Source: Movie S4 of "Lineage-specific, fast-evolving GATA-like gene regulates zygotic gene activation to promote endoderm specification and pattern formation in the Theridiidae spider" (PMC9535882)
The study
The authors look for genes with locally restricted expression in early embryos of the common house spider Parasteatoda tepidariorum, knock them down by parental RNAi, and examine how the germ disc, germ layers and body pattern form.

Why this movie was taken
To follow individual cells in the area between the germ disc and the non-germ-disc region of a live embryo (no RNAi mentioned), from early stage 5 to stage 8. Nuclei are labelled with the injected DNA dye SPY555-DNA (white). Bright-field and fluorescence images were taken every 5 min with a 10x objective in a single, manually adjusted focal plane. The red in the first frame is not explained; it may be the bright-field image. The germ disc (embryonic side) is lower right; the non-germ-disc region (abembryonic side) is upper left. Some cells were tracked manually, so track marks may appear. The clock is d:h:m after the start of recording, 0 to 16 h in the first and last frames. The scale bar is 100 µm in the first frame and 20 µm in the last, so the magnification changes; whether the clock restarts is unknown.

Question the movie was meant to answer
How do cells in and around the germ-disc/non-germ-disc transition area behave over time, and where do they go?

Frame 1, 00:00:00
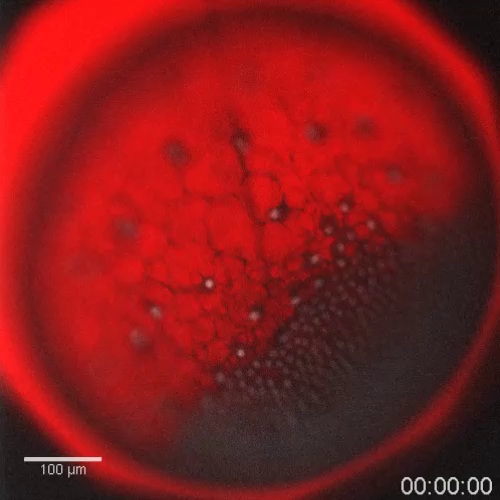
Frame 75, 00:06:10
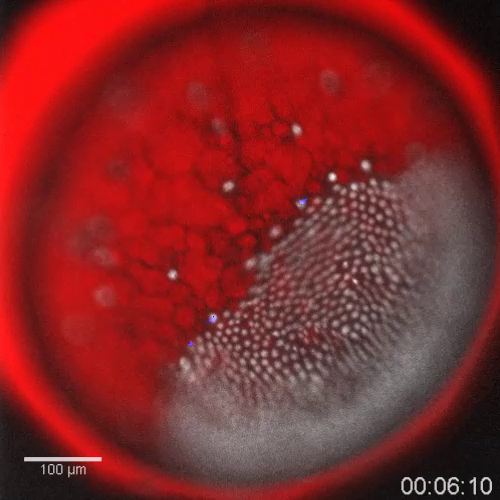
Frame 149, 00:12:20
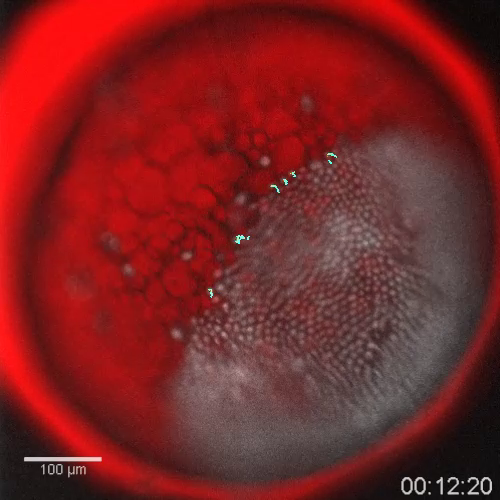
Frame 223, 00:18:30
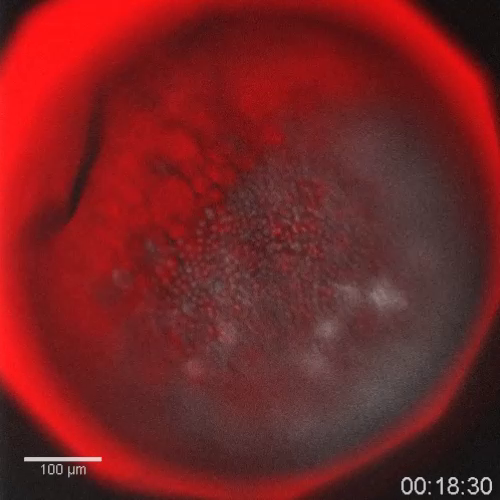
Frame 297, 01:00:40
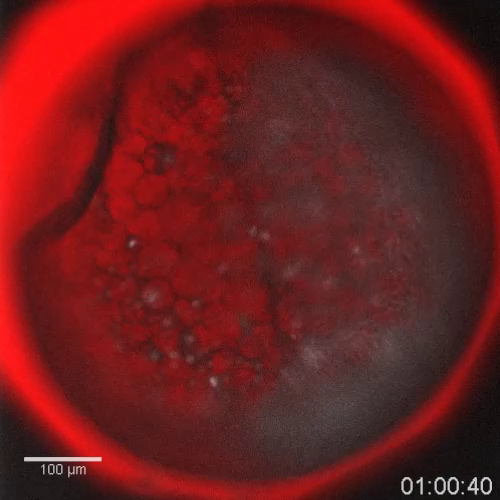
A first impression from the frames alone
The deep patch behind the mid-rim may be, or include, the cumulus, because the disc later thins in the same sector. Seen: a diffuse bright patch appears under the disc from about 9 h. It stays roughly in place until about 14 h while the rim moves on, then resolves into clumps that shift away from the rim. The packed sheet thins over the yolk in this same sector from about 19 h. Known: in this species a group of mesenchymal cells, the cumulus, moves under the epithelium from the disc centre to the rim, and the dorsal field later opens where it arrives. Inference: the notes call the patch internalised rim cells, but cumulus cells, or a mixture, would also explain its depth, brightness, single location and the later local opening. Moving away from the rim is not what a newly arrived cumulus should do. The clumps could therefore be dispersing cumulus cells, endoderm or mesoderm, or deep tissue carried by the yolk.

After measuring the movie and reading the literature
Deep bright patch in spider disc remains unidentified
In the one spider embryo filmed, a bright patch of probably deep-lying cells forms under the germ disc, but the disc first thins about 160–210 µm to one side of it, so the main argument that the patch is the axis-setting cumulus fails and its identity stays open.

Identity could not be tested: this is one embryo, in one focal plane, with no marker, and no cell was traced into the patch. 

During stage 5 of the house spider, cells enter beneath the germ disc at its centre and later at its rim, while the cumulus crawls from the centre to one rim sector and triggers the dorsal opening (established). The first reader asked whether a deep bright patch behind the mid-rim is that cumulus.

The patch is seen (1 of 1 embryo). Against flanks at the same depth, brightness was 1.04 ± 0.05 before 5.5 h, 1.2-1.3 at 9 h and 1.64 at 14 h; light between surface nuclei rose likewise. Nuclei were no more crowded than in the lower-left neighbour, though denser than on the rimward side. Depth is therefore likely, not proven. The patch stayed within about 20 µm over 9.5-14 h, then resolved into four clumps by 18 h.

Two parts of the cumulus argument fail. It is one of two patches, and the lower-left one is stronger. And the single opening did not begin in its sector: by 21 h brightness had collapsed 160-210 µm to the lower left, while the patch's own sector was still covered, if dimming, at 24 h. This is in fixed image positions; the tissue moves, and the clumps do end beside the opening, so a link is not excluded.

The clumps' motion is mixed. Over 16-18 h, reference points limbward and at the disc centre moved 40-80% as far the same way, but the rimward sheet did not, and after 18 h clumps and sheet diverge. Carriage by tissue explains part; active movement or yolk flow may explain the rest.

No arrival from the centre was shown: a faint ridge at 3.5-5.5 h is within about two standard deviations, but the sensitivity of that test was not measured. The patch also stays compact past the expected end of cumulus migration, if the clock starts near 31 h after laying (inferred). In favour of the cumulus, its distance from the rim resembles a fuchi spot in Fig. S7.

The paper uses this movie for rim internalisation and does not mention the patch in the passages read. Its fixed embryos show centre- and rim-derived endoderm and mesoderm beneath the disc. Such mesendoderm is the simplest reading (about 60%), cumulus in whole or part about 30%, focus or crowding about 10%. No rim-to-patch stream was seen, so rim origin is not shown either. The processes are known; only this time course is new.

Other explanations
1. Cumulus, wholly or in part (about 30%).
FOR: compact, about 57 µm. At 10 h it lay roughly 85-90 px (110-120 µm) behind the rim; the fuchi spot in Fig. S7A,C lies about 80 µm inside the rim at late stage 5 by eye. Timing fits if clock 0 is about 31 h AEL (inferred). Clumps end beside the later opening.
AGAINST: no clear arrival. A ridge of 1.07-1.12 drifting from +45 to +15 px over 3.5-5.5 h is within about 2 sd of background. Movie S1 shows an obvious travelling cumulus, though in bright field, so the comparison is loose. The patch stays compact to 14-15 h (about 45 h AEL by inference), past the 40 h end of CM migration in Fig. 1. Opening starts 160-210 µm away.

2. Cumulus at or near the lower-left rim patch (about 20%; compatible with mesendoderm for the mid patch).
FOR: the stronger of the 2 patches, nearest the first thinning.
AGAINST: large cells from outside the disc lie against it, it is seen obliquely near the limb, and no arrival is seen.

3. Focus, tilt or surface crowding as the full explanation (about 10%). The 7-7.5 h line probably is this. The patch is denser than its rimward side. Against: the between-nuclei excess lasts from 9 to 16 h, and clumps are seen before, during and after the defocus near frame 199.

4. Active migration of the clumps away from the rim (about 30% for at least part of the motion, and mainly after 18 h): they diverge from the sheet then, but bulk yolk movement is not excluded.

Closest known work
Nearest: PMC9535882 (source, passages and Figs 1, 5, S7 opened). Same movie, rim internalisation, and a fixed-embryo spot inside the rim. Left as new: only the time course of one unlabelled-identity patch in one embryo.

PMC9574639 (passages opened): cumulus approaches the rim at late stage 5, induces the dorsal field, then disperses with uncertain fate; rim and centre cells spread under the disc. Same framework; no such patch measured in the passages read.

PMC4618530 (passages opened): in Latrodectus and Cheiracanthium the cumulus internalises first, migrates and disperses; labelled cells end in the opisthosoma. Late internalisation at the rim in Latrodectus. Other species, with cell labels that this movie lacks.

PMC5574703 (passages opened): in P. tepidariorum, cumulus arrival at the rim induces disc opening. Supports the premise, not the identification.

PMC4982120 and PMC7128004: search results only, not opened.

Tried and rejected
- Automatic rim position failed after 10 h (-90 to -62 px); kymograph used later.
- The focus-jump detector returned nothing although frame 199 is visibly defocused; it is not evidence of stable focus.
- The Movie S1 cumulus track is rough: it jumps early and meets the mask edge late. No speed is claimed from it.
- Sheet tracks: correlation fell below 0.5 for the limbward point after 18 h, not used; tracking over the patch may be contaminated by the clump.
- Surface nuclei counts as an opening map were too noisy in defocused frames; brightness above yolk used instead.
- The opening was measured in fixed image positions. The rim point in front of the patch moved (245,255) to (275,198) over 14-20 h, away from the opening, while clumps moved toward its margin, so tissue-frame sectors remain uncertain.

